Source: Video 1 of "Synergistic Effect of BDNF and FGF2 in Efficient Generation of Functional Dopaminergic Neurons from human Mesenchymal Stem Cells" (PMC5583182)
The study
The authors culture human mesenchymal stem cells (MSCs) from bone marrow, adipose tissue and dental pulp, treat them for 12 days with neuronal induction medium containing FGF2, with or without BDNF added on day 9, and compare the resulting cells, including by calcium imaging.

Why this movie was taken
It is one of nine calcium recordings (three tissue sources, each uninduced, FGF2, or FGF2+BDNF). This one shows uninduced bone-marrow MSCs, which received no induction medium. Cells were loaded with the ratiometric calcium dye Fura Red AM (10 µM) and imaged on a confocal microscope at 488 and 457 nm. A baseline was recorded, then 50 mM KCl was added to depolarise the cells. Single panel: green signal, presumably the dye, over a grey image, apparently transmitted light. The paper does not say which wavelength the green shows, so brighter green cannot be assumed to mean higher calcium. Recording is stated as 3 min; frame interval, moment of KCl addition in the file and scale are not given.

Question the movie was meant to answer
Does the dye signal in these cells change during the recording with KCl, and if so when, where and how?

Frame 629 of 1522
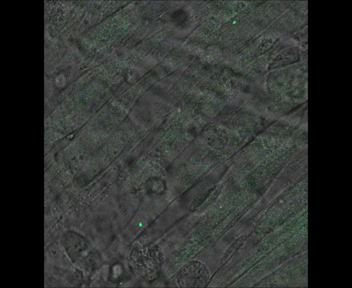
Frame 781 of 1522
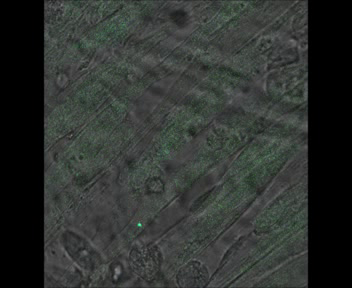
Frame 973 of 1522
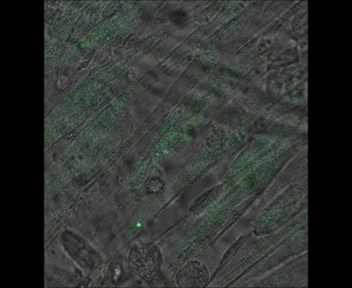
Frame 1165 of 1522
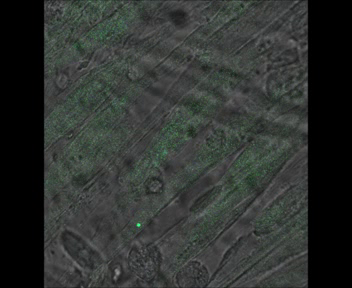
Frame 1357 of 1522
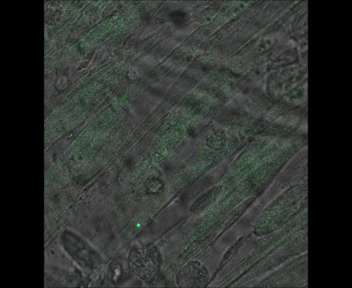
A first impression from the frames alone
Slow, lasting dye rise coupled to narrowing of the layer, with no recovery. Seen: after a lag, well-loaded cells brighten to a plateau while clear strips open between cells. Both changes level off together and neither reverses by the end. Established knowledge: voltage-gated entry should start within seconds, whereas cells in hypertonic medium shrink over tens of seconds. Inference: much of what could be scored as a KCl response in uninduced cells may be shrinkage, thickening or focus and not calcium. This matters for comparing the nine recordings. The large gain exceeds what a fifth less width would give by concentration alone, so something else adds to it.

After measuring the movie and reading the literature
KCl brightening probably reflects cell shape and focus
After potassium was added, six measured stem cells slowly looked 1.5 to 2.6 times as bright, but in the pooled signal both display colours rose together while the layer moved and its focus changed, so the brightening is probably mostly shape and focus, although no control in the paper can prove that.

What cannot be tested comes first: there is no z-stack, no addition without KCl, no isosmotic KCl and no raw pair of wavelengths. The cause of the brightening is inferred.

The brightening is real. Solution enters at frames 430-439, when the transmitted image jumps but the dye image does not. Dye starts rising near 540-625 and saturates near 720-800. All six hand-picked loaded cells brighten, 1.47-2.61-fold, without recovery. Three other dye-bearing regions rise slightly and then dim, so "most of the layer" is too strong.

The layer also moves. Displacement grows from addition and continues after the dye levels off, so the joint plateau is only approximate. Dye bands narrow in two of three cells, by 20% and 11%; the third does not narrow and brightens about 2.6-fold. Dye summed across cells about doubles in four of four profiles. Shrinkage alone is not enough.

Height or focus fits better, imperfectly. Three of four small dots fade almost in place and one brightens. Of four edges measured, two invert contrast, one loses its dark line and one does not change. Cells reshaping through a thin optical section would gain dye in places and lose it in others. Plain focus drift remains a serious rival.

Green and blue speckle are nearly independent and blue dominates in the adipose movie, so they are probably the two excitations (inference). Pooled, both double here and their ratio stays at 4.4; the same measurement shifts in adipose, dental-pulp and FGF2+BDNF recordings. Against this, two of six cells show a transient ratio rise and two of six a late difference, and the paper's own marrow trace falls. Calcium is disfavoured, not excluded.

Movement after addition appears in four of four distinct comparison movies, lasting brightening in one of four. Movement clearly precedes dye in two of five. Hypertonicity is unproven: the group's earlier protocol, the nearest paper opened, replaced HBSS with KCl solution. Seconds are uncertain, since the file holds about 183 pictures and the figure about 680 points.

Fig. 6 is the only figure of this experiment. Its legend says uninduced cells do not respond, while the text gives them a 14% basal value. Separately, the files labelled uninduced and FGF2 dental pulp are pixel-identical at four of four frames compared, although Fig. 6 gives them different traces.

Verdict: a real display brightening, probably mostly optical and mechanical, and poor evidence of calcium. This is a familiar confound (principle stated), so interest is low.

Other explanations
1. Stage or objective focus drift after pipetting, with little cell change (20%). For: dots, edges and sharpness change, including the dot in the dye-poor area. Against: lateral displacement to 2.2 px and boundaries moving apart. A mixture with cell reshaping cannot be separated without a z-stack.

2. Calcium as main cause (12%). Established knowledge: 488-excited Fura Red signal falls with calcium, the shorter-wavelength signal changes little or rises. For: follows KCl; 2 of 6 cells show a transient ratio change, though a G/B rise would mean lower calcium if green is 488. Against: pooled ratio flat, 3 of 9 regions fall, slow onset. An early pooled G/B dip (4.40 to 4.09 at 520-560) is one block with block SD 0.30, so not significant; a dip is clearer in BM FGF2+BDNF.

3. Dye concentrated by shrinkage alone (5%). Against: about 2.6x without narrowing in one cell; summed dye not conserved.

4. Other, including ionic or pH effects on dye, dye redistribution, or display processing (8%). A uniform gain change is excluded by regions moving in opposite directions and a dark region staying near 0.

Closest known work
NEAREST OPENED: PMC4190371 (keyword passages). Same group, hBM-MSC, Fura Red, 488/457; reports no net calcium change in uninduced cells after HBSS was replaced by 50 mM KCl solution. Left as new: only that in this one movie a large, lasting intensity rise accompanies layer movement and focus change with a flat pooled display ratio.

- PMC7565008 (opened at passages): same group, forskolin; says uninduced cells show no change while listing 17-19% changes. No shape analysis in the passages read.
- PMC5072694 (opened at passages): states that large fluorescence need not mean high calcium and depends on dye concentration and environment. Covers the general principle; not MSC or KCl.
- PMC7711227 (opened by keyword): high-KCl review, no match for osmol-, volume or swelling.
- Not opened, search abstracts only: PMC7318612 (z-motion artefacts corrected with a second channel), PMC10380586 (hypertonic shrinkage measured separately from fura-2 calcium), both; PMC6669004 (L-type channels in stem cells).

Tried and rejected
- Uniform display-gain change: rejected, 6 regions rise and 3 fall, dark region near 0.
- Dye conserved under narrowing: rejected, 1.9-2.3x in 4 of 4 profiles.
- Joint plateau of dye and movement: rejected.
- Movement leading dye as a general rule: clear in 2 of 5 movies only.
- Green as the only dye colour: blue also carries dye.
- Early ratio dip in the main movie as a calcium response: within block noise.
- Perfectly flat ratio in every cell: not supported, late 4 of 6 within 2 SE, and 2 of 6 deviate during the rise.
- Matching movie time to the Fig. 6 axis: no consistent scale.
- MOESM8 as an independent large-transient positive control: pixel-identical to MOESM7, so no such control was available.

